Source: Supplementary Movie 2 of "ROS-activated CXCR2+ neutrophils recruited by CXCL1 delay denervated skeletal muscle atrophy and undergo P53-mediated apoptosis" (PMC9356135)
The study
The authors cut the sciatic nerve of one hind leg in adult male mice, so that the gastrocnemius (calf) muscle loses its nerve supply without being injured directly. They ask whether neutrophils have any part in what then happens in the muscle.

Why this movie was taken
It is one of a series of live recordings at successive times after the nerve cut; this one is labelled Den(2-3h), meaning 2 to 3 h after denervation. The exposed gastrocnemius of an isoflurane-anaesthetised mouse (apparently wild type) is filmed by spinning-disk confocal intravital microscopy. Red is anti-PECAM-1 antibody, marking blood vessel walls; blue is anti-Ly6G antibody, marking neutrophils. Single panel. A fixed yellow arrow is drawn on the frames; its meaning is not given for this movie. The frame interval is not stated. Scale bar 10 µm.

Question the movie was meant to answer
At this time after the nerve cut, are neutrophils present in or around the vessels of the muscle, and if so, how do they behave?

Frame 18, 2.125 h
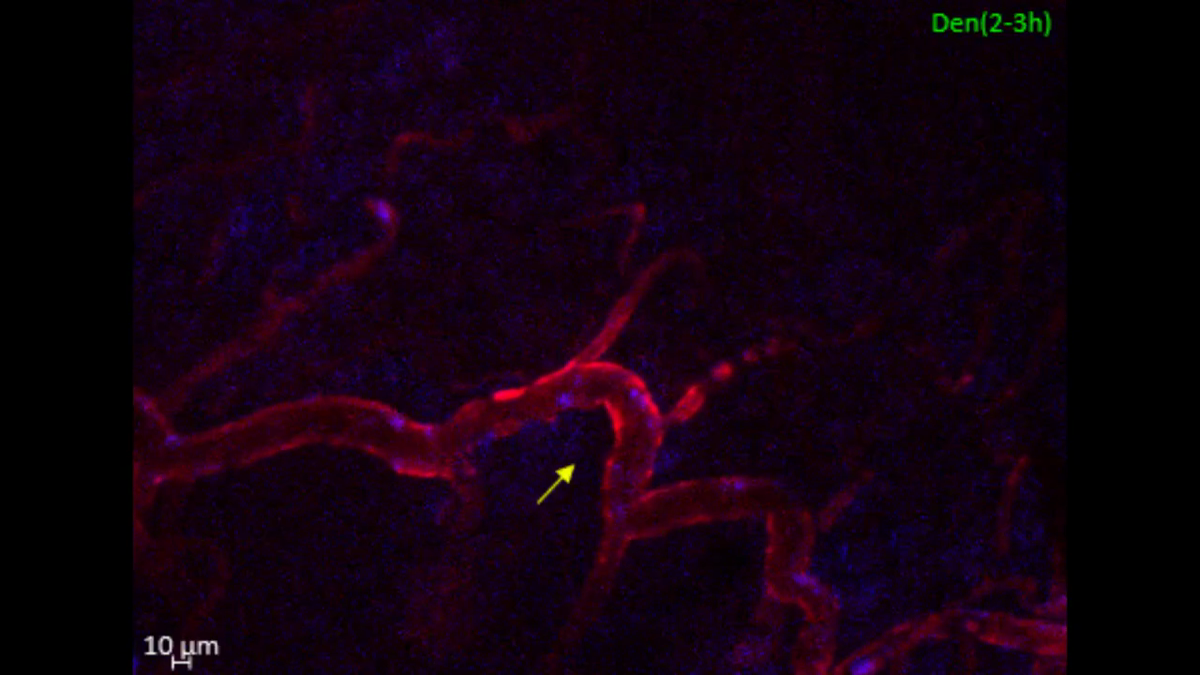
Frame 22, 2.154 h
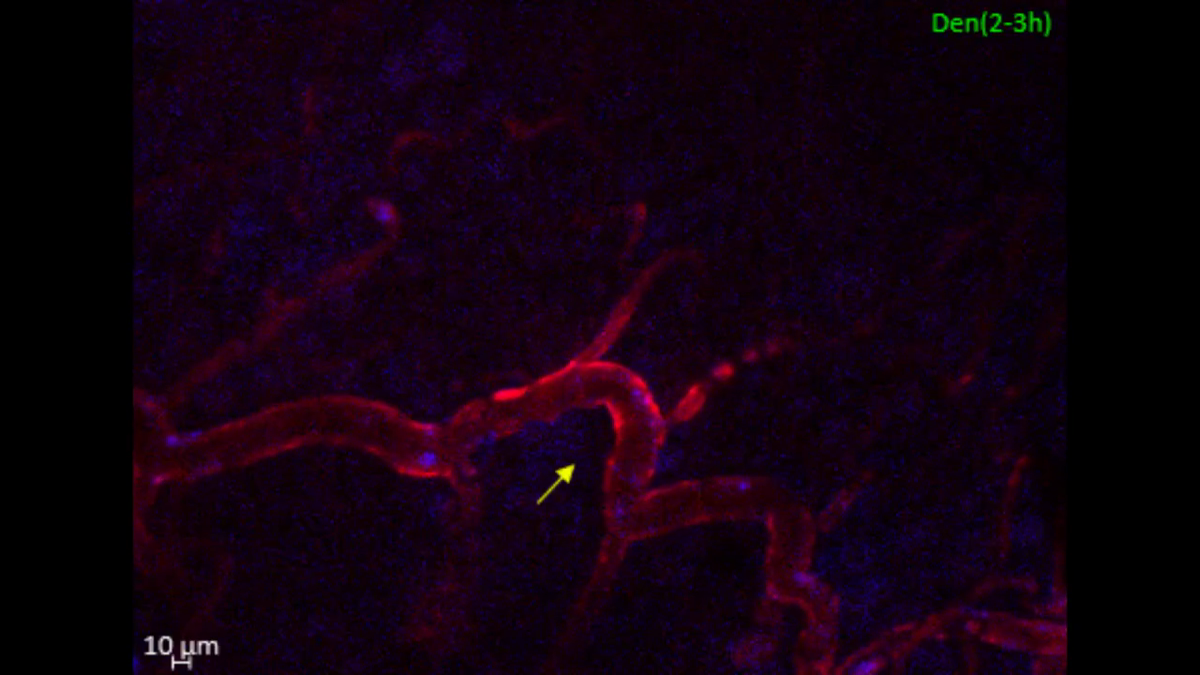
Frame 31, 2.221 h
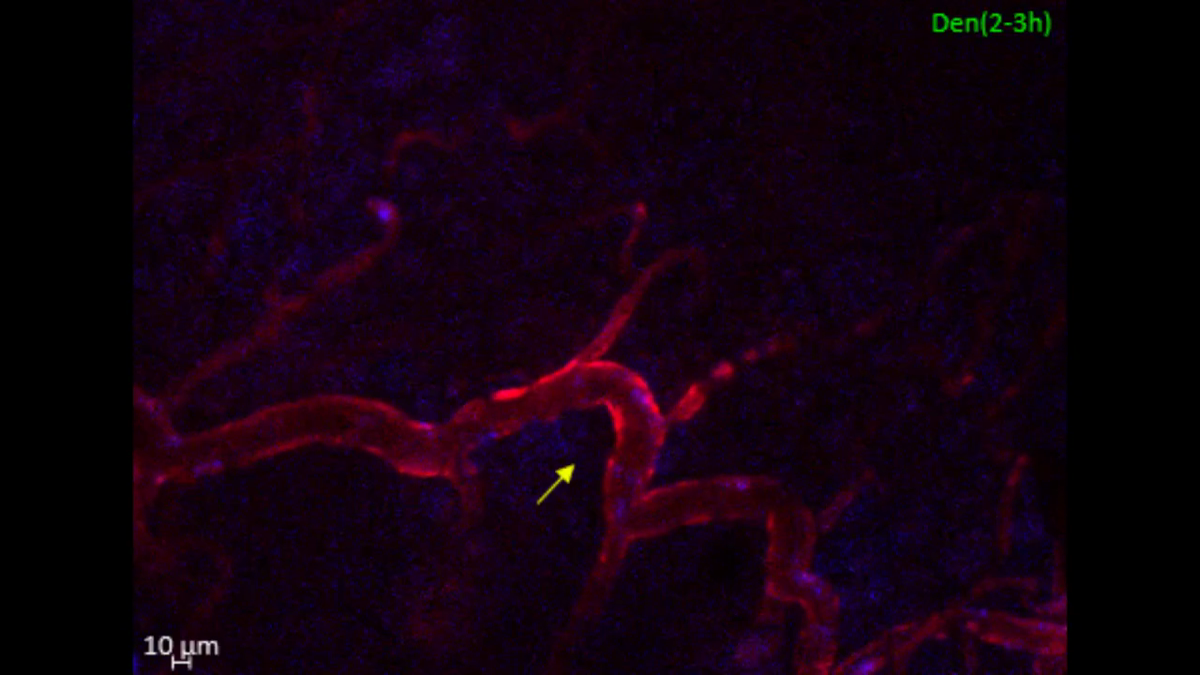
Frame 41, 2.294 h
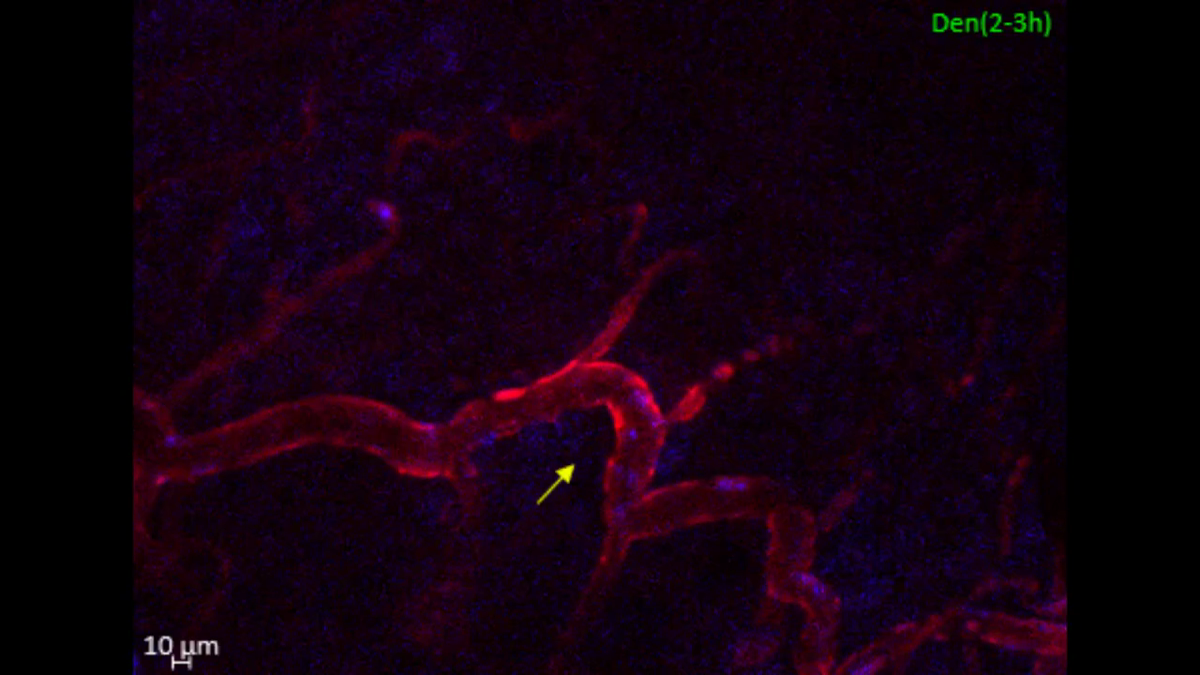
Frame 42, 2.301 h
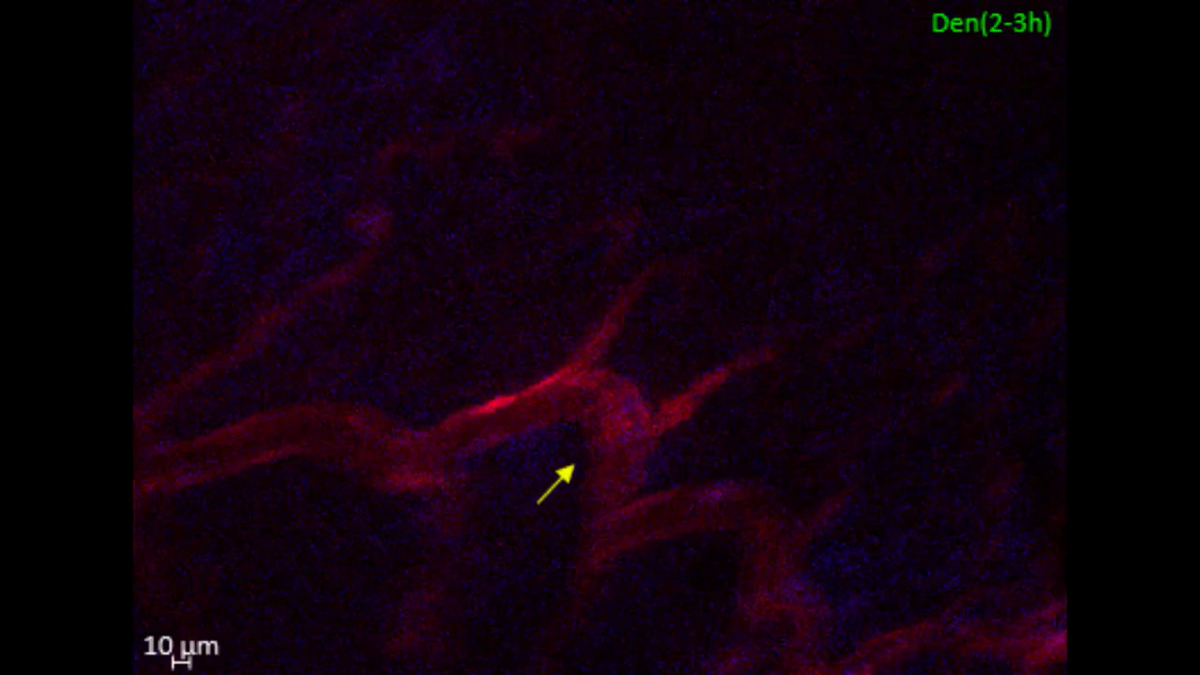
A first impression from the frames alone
If the label hours are real time, the travellers move between usual crawling and usual rolling speeds. Seen: travellers mostly advance 15-35 µm per frame. Arithmetic: one hour over 136 intervals is about 26 s per frame, so about 0.6-1.3 µm/s. Established: venular rolling is usually several µm/s or more, and intraluminal crawling is usually well below 1 µm/s. Inference: either the frames are much closer together than the label implies, or these are unusually slow rollers or fast crawlers. The same uncertainty affects 'arrest': with frames about 1 s apart, a cell held for 94 frames has been held for only about a minute and a half.

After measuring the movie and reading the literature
Movie's hour label is probably not its running time
In three movies of what looks like one muscle vessel, neutrophils glide downstream by about 25 µm per frame although the hour labels would imply very different frame intervals, so the labels probably say when filming was done rather than how long it lasted, and speeds in real time cannot be read from them.

Seen: neutrophils advance along the venule in repeated oblique streaks, all one way. Displacement grows roughly linearly over one to four frames and the signal disappears when frames are shuffled; 14 tracks have a median of 24 µm per frame. The first reader's step size is right. What was untested is the clock.

No metadata could be read and the Methods give no interval, so the test is indirect. Movies 2, 3 and 4 show what looks like one vessel, labelled 2-3 h, 3-6 h and 6-12 h. If labels were recorded spans, frames would be 26, 47 and 113 s apart. In 3 of 3 recordings with measurable travellers the median step is instead alike: 26, 28 and 25 µm, from 54, 92 and 21 downstream triplets. Movie 1 has none and cannot vote. The pattern of held cells also changes at the same rate per frame in Movies 2 and 4, and more slowly in Movie 3. Held cells barely shift: below 0.1 µm/min on the label clock, against published crawling of 6-10 µm/min. Finally, the held-cell pattern breaks between the end of Movie 2 and the start of Movie 3 (0.23, with vessel walls matching at 0.90).

Some measurements pull the other way. With a wider window, Movies 3 and 4 keep a minor, broad excess of 100-190 µm steps, about 28 against 124 and 9 against 41 at the usual step, and Movie 2 does not. They may be faster cells or false links. The frame-dropping control worked in Movies 2 and 3 but was indistinct in Movie 4. The join from Movie 1 to Movie 2 is less broken (0.36), and held-cell tracking favours still cells. All three movies may come from one mouse.

Inferred: the labels name the period of filming, and frames are probably a few seconds apart or less. At about 1 s, the speed would resemble the 33 µm/s of P-selectin rolling caused merely by exposing mouse muscle. Molecular mechanism and absolute speed are untested; about 1 µm/s alone would fit slow rolling in flow chambers.

The paper reports that cells rolled, crawled and accumulated, with stills in Fig. 3. Nothing biologically new remains. The useful result is a caution, limited to Movies 2-4: speeds and dwell times in hours should not be read from these labels, and an arrest of 94 frames may have lasted only minutes.

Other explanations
Real time, unusually slow rolling: 0.97 µm/s in M2 alone lies within E-selectin slow rolling in flow chambers (0.3-1.6 µm/s), but must fall to 0.60 and 0.21 in proportion to the labels, with near-motionless held cells. About 0.06.
Equal interval near 26 s, labels wrong only for M3 and M4: fits equal steps, not the held-cell stillness or the M2-M3 break. About 0.08.
Frames discarded or speed edited, equally spaced but sparse: not excluded; labels still useless as a clock. About 0.1, overlapping with the previous rival.
Fast crawlers: coherent motion is downstream only and spans hundreds of µm. About 0.01.
Aliased free-flowing cells or chance linkage as the source of the main peak: against the lag series and nulls. Below 0.01; may contribute to the long-step tail.

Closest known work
Nearest: PMC3102115 (opened): exteriorising mouse cremaster induces P-selectin-dependent rolling at 33.1 µm/s in 30 µm venules. The present step would match at about 1 s/frame; differs in muscle, nerve cut and measured clock. What is left as new: only that this paper's movie labels are unsafe as a clock; no new biology.
PMC4010495 (opened): rolling and adhesion in exposed quadriceps venules after exercise, no denervation.
PMC3603207 (opened): CXCL1-stimulated cremaster, rolling 64 µm/s.
PMC4411303 (opened), PMC5098908 (opened): slow rolling 0.3-1.6 µm/s in flow chambers.
PMC4007766 (opened): luminal crawling 6-10 µm/min.
One search for denervated-muscle rolling returned only the source itself.

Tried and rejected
Motion blur as an exposure clock: along-vessel size 5.1 µm moving (211) against 4.5 µm held (262), ratio 1.11 vs 1.00, overlapping quartiles; too weak. Container metadata: only PNG frames present. Stepwise brightness of held cells between movies (20 to 26, 36 to 50): display scaling may differ, not relied on. M1 as a speed test: no travellers. M5 not measured: different vessel, so no shared centreline. First estimator stopped at 79 µm and could have hidden M4's expected 110 µm step; repeated to 200 µm, which exposed the minor long-step tail now reported.

